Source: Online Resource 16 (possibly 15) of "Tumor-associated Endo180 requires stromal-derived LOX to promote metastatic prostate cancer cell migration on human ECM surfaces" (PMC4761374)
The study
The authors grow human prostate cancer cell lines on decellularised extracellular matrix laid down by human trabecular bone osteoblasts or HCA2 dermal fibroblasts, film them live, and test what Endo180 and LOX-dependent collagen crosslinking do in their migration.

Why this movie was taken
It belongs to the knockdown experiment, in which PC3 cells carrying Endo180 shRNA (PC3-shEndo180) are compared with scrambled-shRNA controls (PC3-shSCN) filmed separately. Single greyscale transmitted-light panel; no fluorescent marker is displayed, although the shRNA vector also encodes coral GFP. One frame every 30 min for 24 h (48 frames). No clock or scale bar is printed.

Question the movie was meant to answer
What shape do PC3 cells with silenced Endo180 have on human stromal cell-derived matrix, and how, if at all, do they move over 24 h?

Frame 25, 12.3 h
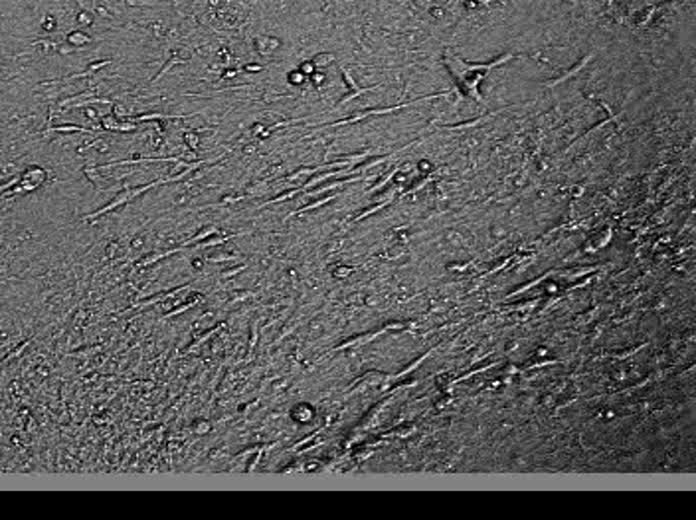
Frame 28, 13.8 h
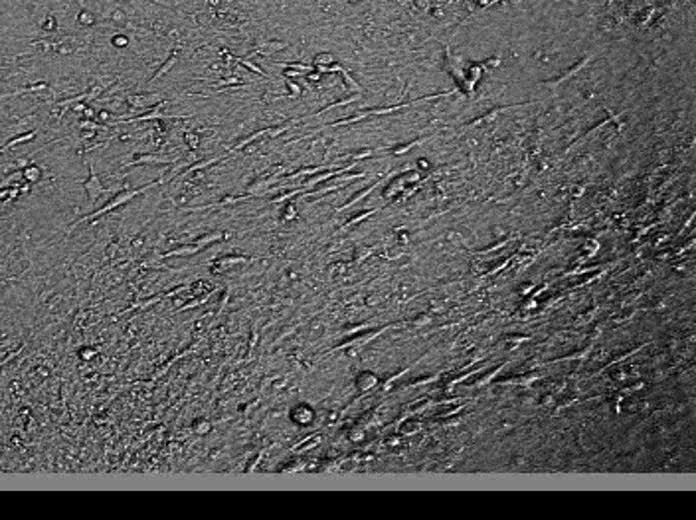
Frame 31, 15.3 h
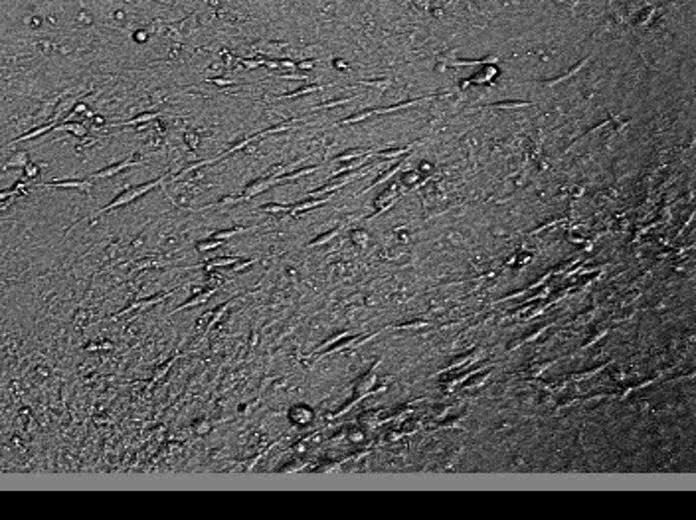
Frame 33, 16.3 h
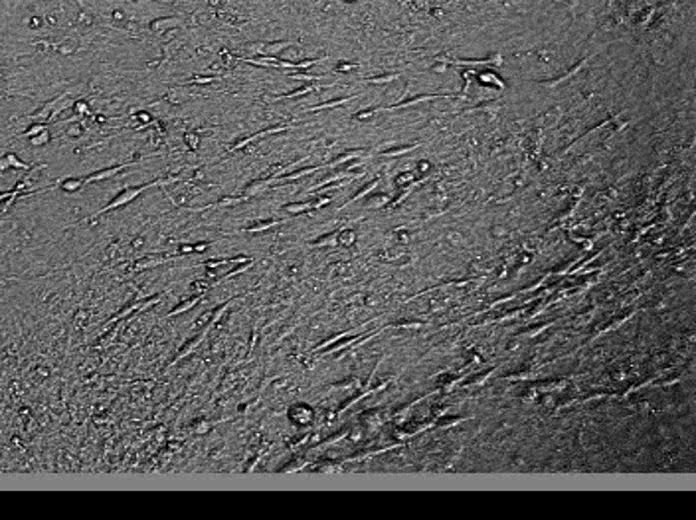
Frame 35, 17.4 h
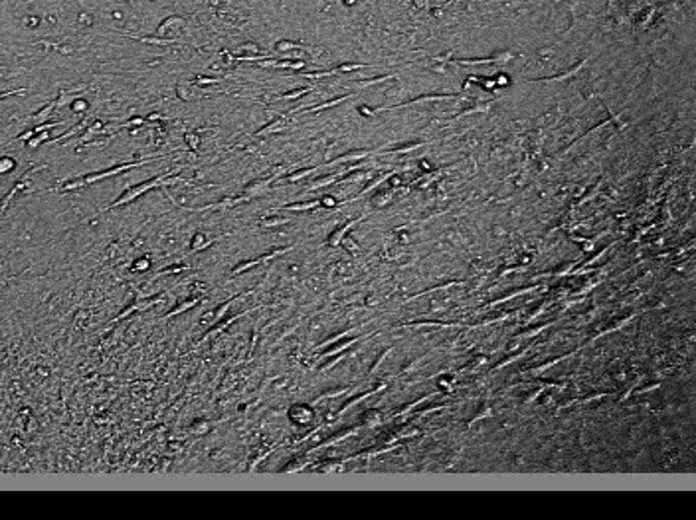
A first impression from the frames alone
Neighbouring spindles round up in local, near-synchronous bursts while adjacent groups stay spread. Seen: a tight set of spheres in the upper centre at 12.3 h, a refractile row at right at 13.8-15.3 h, and about ten refractile bodies in the central group at 21.4-22.0 h, each largely respread within 1-2 h. Unrelated divisions should be scattered in time, and a dish-wide disturbance should hit all groups together; neither pattern is seen. Inference: the groups may be clonal sisters with matched cycles, or contraction and adhesion loss may spread between cells through contacts or shared fibres. Respreading argues against collective death. Some clustering could be chance, because crowded areas hold more cells to divide.

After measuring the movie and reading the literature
Neighbouring cancer cells sometimes divide almost together
In the clearest of three reported bursts, three touching rounded cells become six, so it is cell division; divisions cluster more than chance in this one movie but not in the one other movie tested, and whether the neighbours are relatives with matched cycles is likely but untested.

The main limits come first. Clustering of divisions failed its one repeat test (0 of 1 movies; 9 close pairs against 8.8 expected in MOESM17), the controls were not scored, and kinship could not be tracked. What follows concerns one field.

Of the three reported bursts, one stands as described. In the upper centre a triangular cell and two parallel spindles become three touching spheres at frame 25 and six smaller bodies at 26-27, which then elongate. All three spheres double, so this is division. A fourth neighbour rounds at 23 and is two cells at 24. A flat cell touching the spheres and a bent spindle beside them do not round, which argues against mechanical contagion there. The right-hand row is only two mothers and their daughters. The central group holds about four mothers near frames 42-43; the count of about ten includes daughters, a long-lived refractile body, a vacuolated cell and debris. Drift is negligible.

I scored 47 mothers by eye, unblinded; 38 are clear. With positions fixed and times shuffled, pairs within 60 px and 1.5 h number 26 against 13.7 expected (p=0.0016). This leans on two episodes: without them, the clear events give 7 against 5.0 (p=0.20). The tightest burst, three mothers within 40 px, is not unusual by itself (p=0.55). Nearby divisions also avoid separations of 3-10 h (21 pairs against 63 within 80 px), and this survives removing both episodes, but I chose that window after seeing the lag histogram. MOESM17 leans weakly the same way (80 px, p=0.08).

Going backwards by eye, the four upper-centre cells that divide at 23-25 appear as a row of four at the first frame, two joined like new sisters and one a small sphere that spreads at once. Shared birth time, hence shared phase, is the simplest cause. That is inference, about 55% likely; chance with local density is the chief rival at about 30%.

In the passages and figures read, the paper reports no division timing: rounded cells are counted as a migratory mode and proliferation is an MTT endpoint. Mitotic spheres could add to the rounded class, but I did not measure how much. Fig. 5d labels this field fibroblast matrix. Correlated cycle times in sister cells are long known; the nearest paper opened is PMC6303304, with PMC13473582 and PMC9822260 in support. Only the setting is new, and no link to Endo180 is shown.

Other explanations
1. Chance plus local density. For: the largest 40 px burst is not unusual (p=0.55), clustering is not significant without two episodes (p=0.20), MOESM17 shows none (p=0.53). Against: whole-field Knox p about 0.001 with positions fixed. Inferred likelihood 0.3.
2. Local environment, or density that changes with time as cells move in and multiply, which time-shuffling does not fully remove. Not tested; 0.1.
3. Contagious contraction or adhesion loss through contacts or fibres. For: touching cells round within 1-2 frames. Against: in the key burst each sphere yields two cells; one flat cell touching them and one bent spindle beside them stay spread at f25-27; of two touching spindles at f31 one divides and the other does not. Matrix strain was not measurable; 0.04.
4. One mother and her fragments, or death. For: part of the central group is old debris. Against, in the upper centre: three spheres, six similar bodies, all respread. Below 0.05 for that burst.
5. Imaging artefact: excluded by a check and spread cells in the same frames.

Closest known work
Nearest: PMC6303304 (opened): in leukaemia MOLM-13 cells sister cycle durations correlate (r=0.85, mean difference 2.3 h, 85 sister pairs). Same: relatives divide close together. Differs: tracked lineages, non-adherent cells in trenches. PMC13473582 (opened): bone marrow stromal colonies divide more synchronously than an uncorrelated branching model, and it states sister correlations have been reported since the 1950s. Differs: primary cells, single-cell-derived colonies. PMC9822260 (opened): sister and cousin interdivision correlations in datasets including neuroblastoma and colorectal cancer cells. Differs: lineage data, not spatial bursts. What is left as new is only the setting: one field of PC3-shEndo180 cells on stromal matrix, with kinship unproven. Other papers were seen only in search listings.

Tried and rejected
An unrestricted ring-spot detector fired on thousands of matrix granules (20,267 hits), so it only proposed strips for scoring by eye. An 11-h second division was suspected from events recurring after about 22 frames, but the 21-23-frame lag bin was not significant (80 px, 11 vs 8.7), most upper-centre daughters had not divided again by frame 47, and cells between f10 and f34 could not be followed with certainty; no short cycle is claimed. Contagious rounding was rejected for the upper-centre burst on the three-to-six count. A repeat of the clustering in MOESM17 was tested and not found.

